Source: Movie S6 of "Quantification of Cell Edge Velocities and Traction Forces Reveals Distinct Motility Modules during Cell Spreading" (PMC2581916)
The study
The authors let immortalized mouse embryonic fibroblasts spread on fibronectin-coated cover glass. They divide spreading into early, middle and late phases by how fast the contact area grows, and compare edge movement, traction force, the protein VASP and drug responses between phases.

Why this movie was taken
It follows part of one cell in the late phase (P2), transiently transfected with GFP-VASP. VASP binds actin filaments and adhesion proteins and stimulates actin polymerization. No drug is mentioned for this movie. Left: GFP-VASP fluorescence, described as TIRF, which excites only a thin layer next to the glass. Centre: DIC of the same field. Right: merge; by appearance GFP-VASP is green and DIC red (colours not stated in the caption). The printed clock runs from 0 to 795 s over 160 frames, so about 5 s per frame. Scale bar 10 µm.

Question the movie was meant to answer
How does the cell edge move during late spreading, and where is VASP while it does so?

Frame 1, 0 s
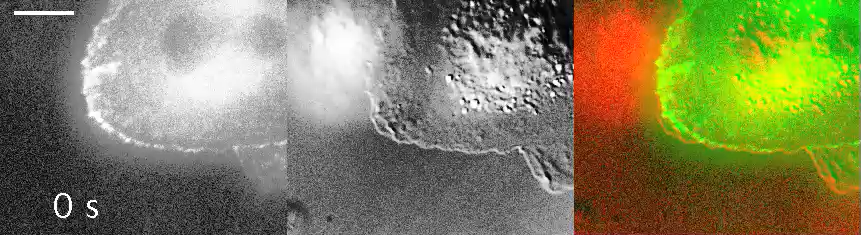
A fibroblast spreading on fibronectin advances by polymerizing actin against the membrane of its thin lamellipodium, while integrin adhesions grip the glass and myosin pulls the network rearward. The balance of these processes decides whether the edge extends, stalls or retracts. VASP links to both sides of that balance: it helps filaments elongate at the membrane, and it also binds adhesion proteins. The experiment asks which of these sites VASP occupies as the edge moves late in spreading, when contact area is growing more slowly.

Here the cell already has a broad, flat margin around a thicker, vesicle-rich body. GFP-VASP is concentrated in a narrow, beaded line along the curved margin, with wider patches reaching inward on one side. The beads probably mark clusters at small young adhesions, but a patchy leading-edge pool could look similar, and one frame cannot separate them. DIC shows a raised rim along much of the same margin, perhaps a slight fold or ruffle. Farther along, a dimmer flap extends beyond the VASP line; it may be a thin protrusion of this cell or part of a neighbour. The diffuse glow over the body is probably unbound GFP-VASP in thicker cytoplasm, so it should not be read as adhesion. Direction of edge movement cannot yet be judged.

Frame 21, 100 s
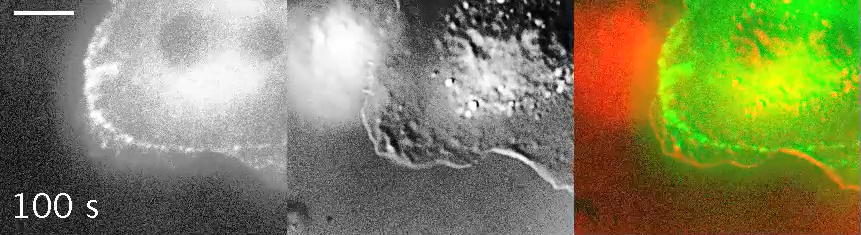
The margin is now advancing in local protrusions, leaving its earlier VASP line behind. Actin polymerization probably drives this by extending lamellipodia past established adhesions. In DIC, the rounded corner starts to bulge within the first half minute, and the bulge then spreads along the margin, reaching roughly 2–3 µm beyond the old rim. The flap also widens sideways, filling its notch by about 60 s; this continuity makes it a protrusion of this cell, not a neighbour. By 85–90 s, however, its front has been drawn back nearly 2 µm into one thick ruffle, probably by rearward actin flow or myosin tension. One stretch is therefore already folding while others extend.

Most VASP beads barely move while the membrane passes them, which favours adhesion clusters anchored to fibronectin over a pool riding the leading edge. By 85–100 s, fainter VASP spots appear ahead of the old line at the corner, probably new adhesions forming under the protrusion. The advancing edge itself carries no comparably bright VASP line, although a lifted lamellipodium would be poorly excited by TIRF. Folds behind the corner's rim suggest some ruffling.

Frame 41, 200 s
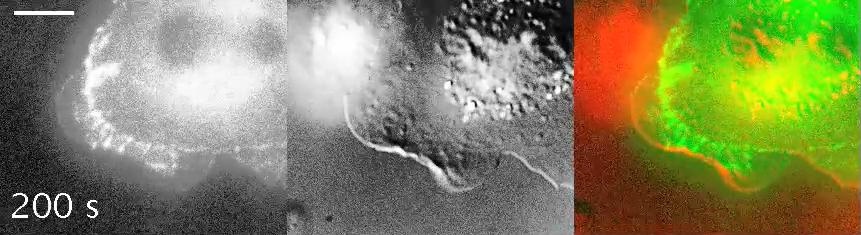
[clock 200 s] The fibroblast now protrudes and retracts on neighbouring stretches of one margin, which points to local rather than cell-wide control of actin. The side facing the adjacent cell advances about 3 µm, and the lower lobe about 4 µm. Between them, the corner first raises a fold behind its thin edge (by 115–135 s). From about 150 s this edge draws back to meet the fold, leaving one thick ruffle by 185 s. Probably this sheet was poorly attached and was swept back by retrograde flow or tension.

VASP clusters multiply beneath the lobe, especially after 165 s, forming a broad band up to several µm ahead of the old line, which stays in place. They trail the advancing edge, as expected for new adhesions, and the withdrawn corner stops close to their outer limit, suggesting they hold the gained ground. A faint VASP-channel outline at the side edge may be a weak leading-edge pool or simply thin cytoplasm.

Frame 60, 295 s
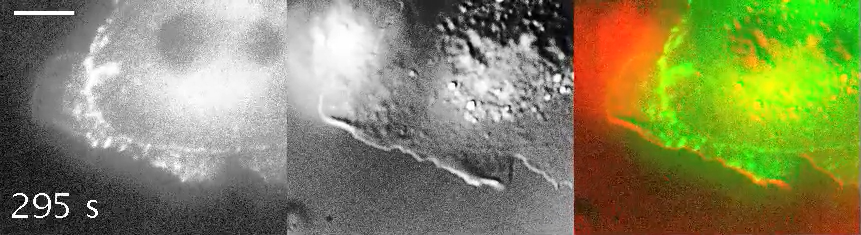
The fibroblast passes both protrusion and folding sideways along the lower lobe while its side margin keeps extending, so neighbouring stretches remain out of phase. The side edge advances steadily, about 4 µm, presumably by actin polymerization. A thin VASP line travels with it, clearest around 230–280 s and brighter than the sheet just behind, which now favours a real leading-edge pool over thin cytoplasm alone.

The lobe's near part collapses first: its thin edge closes onto the thick fold by 215–230 s. The far part is still spreading toward the flap, gaining about 5 µm outward into the recess until roughly 270–290 s. The fold's free end pauses until about 265 s and then follows, leaving its former tip about 2 µm back. The turning point covers about 9 µm of margin in 90 s. This looks like a poorly attached sheet being folded progressively rearward, probably by retrograde flow or myosin tension.

VASP clusters fill the lobe and now reach almost to its rim. Between corner and lobe, where clusters already lie just behind the edge, the margin barely moves. Both fit adhesions limiting retraction, though this is correlation only.

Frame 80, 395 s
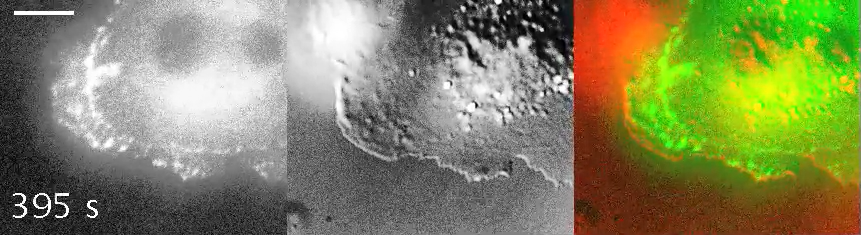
The fibroblast's side margin switches from protrusion to retraction, repeating what the corner and lobe did earlier. The corner thickens into a strong ruffle by about 310 s. From then to about 360 s the ruffle swings inward and extends up the side, drawing the edge back nearly 3 µm before it slows. Retraction begins beside the corner at about 300 s and reaches a stretch 6 µm farther up the side by about 335 s, so the switch spreads along the margin rather than occurring everywhere at once. Rearward actin flow or myosin tension probably peels back a loosely attached lamellipodium.

VASP changes location with this switch. The faint line at the side edge is lost, while bright clusters appear ahead of the old bead line by 330 s, then multiply until the withdrawn edge rests almost on the outermost ones. This suggests new adhesions form as tension rises and stop the retraction, though their formation could equally be its consequence.

Beside the ruffle, toward the lobe, a thin new edge advances 1–2 µm from about 345 s, so that previously stalled stretch can restart. The lobe's far end, its last part to advance, folds back about 2 µm, while the rest of its rim barely slips.

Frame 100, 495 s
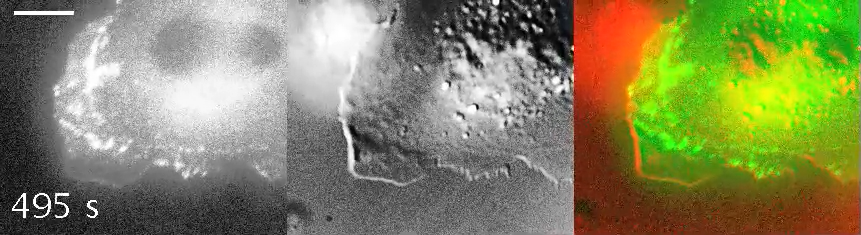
The fibroblast builds a broad lamellipodium on ground the corner had given up by about 185 s, so retraction there reset the edge rather than ending its advance. The thin edge already growing beside the side ruffle extends 4–5 µm more at about 2.5–3 µm per minute, presumably by actin polymerization. Protrusion also spreads toward the lobe, starting on the next stretch only at about 465 s. A faint VASP line marks the front from about 475 s, supporting a modest leading-edge pool. The bright VASP clusters stay behind at the former margin, near a step or fold in DIC. The sheet contains almost no clusters yet, so this new ground is probably weakly anchored. Its side-facing edge already thickens and turns inward from about 470–480 s.

Meanwhile retraction continues up the side, where the edge draws back another 1–1.5 µm, away from the neighbouring cell. The lower side edge, beside bright VASP clusters, barely moves. The lobe loses its smooth fold and becomes serrated, with VASP in short streaks reaching the rim. Adhesions probably pin the teeth while tension pulls back the membrane between them, strengthening the anchoring interpretation without proving it.

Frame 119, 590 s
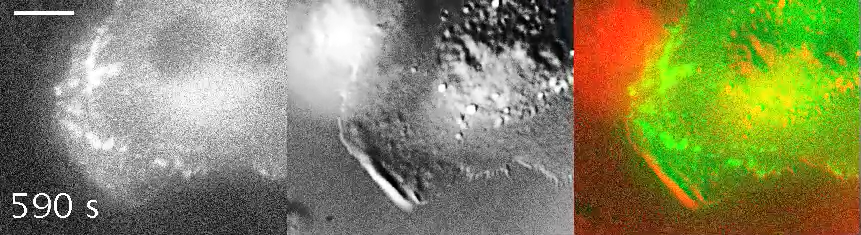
The fibroblast's newly extended sheet is being folded back from one side while its front is still advancing, so protrusion and withdrawal overlap in one lamellipodium. The front gains roughly 3–4 µm more at a steady 3 µm per minute, probably still through actin polymerization, and reverses only where the ruffle overtakes it, at about 580 s near the corner. The thick side ruffle swings inward by about 3–4 µm and has nearly consumed the thin front by 590 s, when a second ridge lies behind the rim. Rearward actin flow or myosin tension probably drives this peeling. At the ruffle's trailing end a thin edge extends again from about 550 s, by 1–2 µm, so protrusion restarts behind the fold.

The ruffle pivots where the margin meets bright VASP clusters, while the almost cluster-free sheet moves, which supports adhesions as the restraint. The faint leading-edge VASP line dims after about 525–550 s although the front keeps its speed, so loss of detectable VASP does not stop protrusion at once. Fine VASP speckles appear in the sheet near the ruffle from about 520–545 s, possibly new adhesions, but the last fluorescence frame is too noisy to follow them. The serrated lobe barely moves.

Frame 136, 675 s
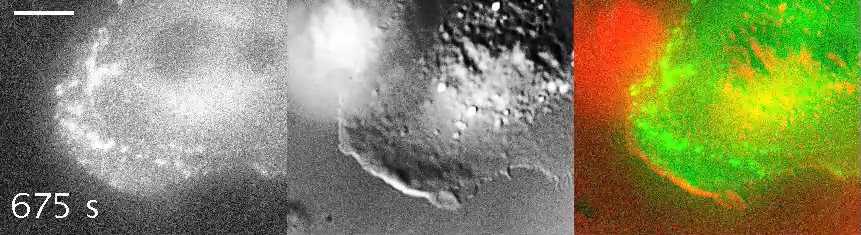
The fibroblast keeps drawing its corner lamellipodium back while protruding on both sides of the ruffle, so withdrawal travels along the margin with new extension beside it. The two ridges merge into one thick ruffle by about 630 s. This ruffle retreats roughly 2–3 µm as its free end shifts several µm toward the lobe, then slows after about 645 s. The point of reversal moves along the edge at roughly 7 µm per minute, close to its pace in the lobe earlier. Rearward actin flow or myosin tension probably still drives the folding. Ahead of it, a thin sheet spreads into the recess between corner and lobe, most clearly from 620 s, and by 675 s projects as a small flap beyond the ruffle's end, presumably through renewed actin polymerization. Behind it, the corner's thin edge gains about another 1 µm by 640 s and then stalls. No distinct VASP line is resolved at the flap's front.

VASP spots multiply across the previously sparse sheet by 615–645 s, ahead of the persistent older clusters. This strengthens the case that the earlier speckles were new adhesions. They appear as the ruffle slows, consistent with anchoring regained ground, but tension could equally have promoted them.

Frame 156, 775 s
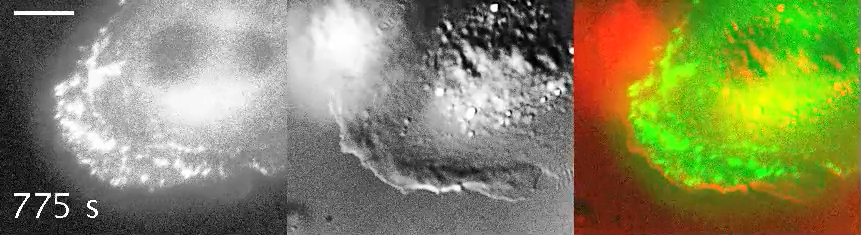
The fibroblast shifts protrusion from the corner to the stretch toward the lobe and also renews it beside the neighbouring cell. The small flap beyond the ruffle folds back by about 710 s. From about 700 s a thin sheet spreads from the ruffle's end across the recess and past the old serrated rim, reaching over 10 µm sideways and about 4–5 µm outward, presumably by actin polymerization. By 760–775 s a raised fold appears within it while its front remains extended, possibly the start of another ruffle. The side edge, which had been withdrawing or still, advances about 2 µm past its VASP clusters by 760 s, becoming wavy and thicker from about 740 s.

VASP spots in the corner's retracted zone reach almost to the rim and brighten gradually until about 760 s, as expected if young adhesions mature. That margin barely moves but becomes scalloped, consistent with adhesions pinning it under tension, until a thin smooth edge starts to bridge the scallops at about 770 s. The new sheet has only dim VASP signal and few clusters, so protrusion again precedes visible adhesion assembly.

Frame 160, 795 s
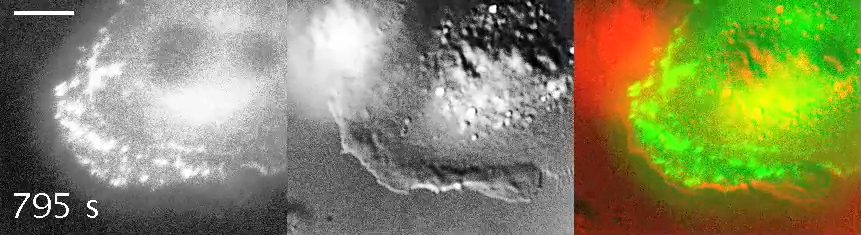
The fibroblast is probably beginning another ruffle in its newest sheet. Over these 20 s the raised fold becomes sharper and more continuous behind the front, while the sheet's far end gains about 1 µm sideways and the rest of its front stays nearly still. Actin polymerization is probably still holding the front out as rearward flow or tension lifts the sheet behind it. The movie ends before this edge withdraws, so that withdrawal is not shown.

Between the corner and the old ruffle, protrusion restarts: a thin smooth edge replaces the scalloped rim and bows out by up to about 1 µm. VASP clusters behind it keep their positions, as expected if they are adhesions gripping fibronectin. The new sheet still lacks a comparable cluster band.

Across the movie, late spreading proceeds by local protrusion, ruffling and partial withdrawal that pass along the margin; the stretches from corner to lobe do this twice, about 6–8 min apart. VASP is mainly in adhesion-like clusters that fill in behind the edge, often as it withdraws, with only a faint, intermittent line at some advancing fronts. Whether the clusters stop retraction or result from it remains unresolved.

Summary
The spreading fibroblast advances its margin by cycles that run out of step along the edge. A thin lamellipodium extends at about 2–3 µm per minute, presumably by actin polymerization. It then lifts into a ruffle and partly withdraws, probably through rearward actin flow or myosin tension. VASP-rich clusters, probably adhesions on fibronectin, fill in behind.

At 0 s, VASP lines the margin in beads. By 100 s the membrane has passed them, and they stay in place, while the flap has already folded back. The corner ruffles by 185 s. Folding then crosses the lobe from about 200 to 290 s, and the side advances until 300–335 s before withdrawing. From about 350 s a nearly cluster-free sheet grows at the corner. It folds back between about 475 and 645 s as VASP spots appear beneath it. From about 700 s, protrusion moves toward the old lobe, where a fold sharpens by 795 s, and resumes at the side.

Despite the withdrawals, corner, side and lobe end about 6–7 µm beyond their first margin, so the cycles produce net spreading.

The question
The edge moves by local protrusion, ruffling and partial retraction, with net advance. The stretches between corner and lobe reverse twice, about 6–8 min apart; in other cells, whole-lamellipodium cycles of about 10 min are known [PMC3914813]. VASP is mainly in nearly stationary clusters behind the edge. New clusters appear ahead of older ones, often while the edge ruffles or withdraws. Compare 495 s, when the protruding sheet is almost empty, with 700 s and 795 s, when its ground is populated. VASP also forms a faint line at some advancing fronts (230–280 s and around 475–525 s).

The movie answers partly: edge behaviour and the main VASP location are clear. It shows one cell, without an adhesion marker or force measurement, and two cycles cannot establish a regular period. TIRF may also miss VASP in lifted ruffles. Excess Ena/VASP has been reported to make lamellipodia prone to lifting in ruffles [PMC7239657], so GFP-VASP itself could add to the folding.

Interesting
1. Reversal travels along the margin at roughly 6–8 µm per minute from corner to lobe, both times (200–290 s, 580–675 s), and also runs up the side (300–335 s). Protrusion often restarts beside or behind it. Lateral waves are known in other spreading cells [PMC3914813]; here tension or actin signalling could pass between stretches. The movement is clear, the mechanism a guess. Kymographs along the whole edge, with Rac or myosin inhibited locally, would test it.

2. Withdrawing edges tend to stop near the outermost VASP clusters, and the margin there becomes serrated or scalloped (495 s, around 750 s). Clusters may act as a ratchet that keeps gained ground. In other spreading cells, new adhesions slow actin flow locally within seconds [PMC2535565], which fits. The association is fairly firm, its direction unknown here. Imaging paxillin with VASP on micropatterned fibronectin, or severing single adhesions by laser, could show whether the edge then slips.

3. The faint leading-edge VASP line dims some 25–60 s before reversal, both at the side (after about 280 s) and at the corner sheet (after about 525 s), while the front keeps its speed. Loss of VASP might precede the switch to withdrawal, but lifting out of the TIRF layer could look the same, and the line is barely above background, so confidence is low. Alternating TIRF with epifluorescence, alongside a membrane marker, would separate these.

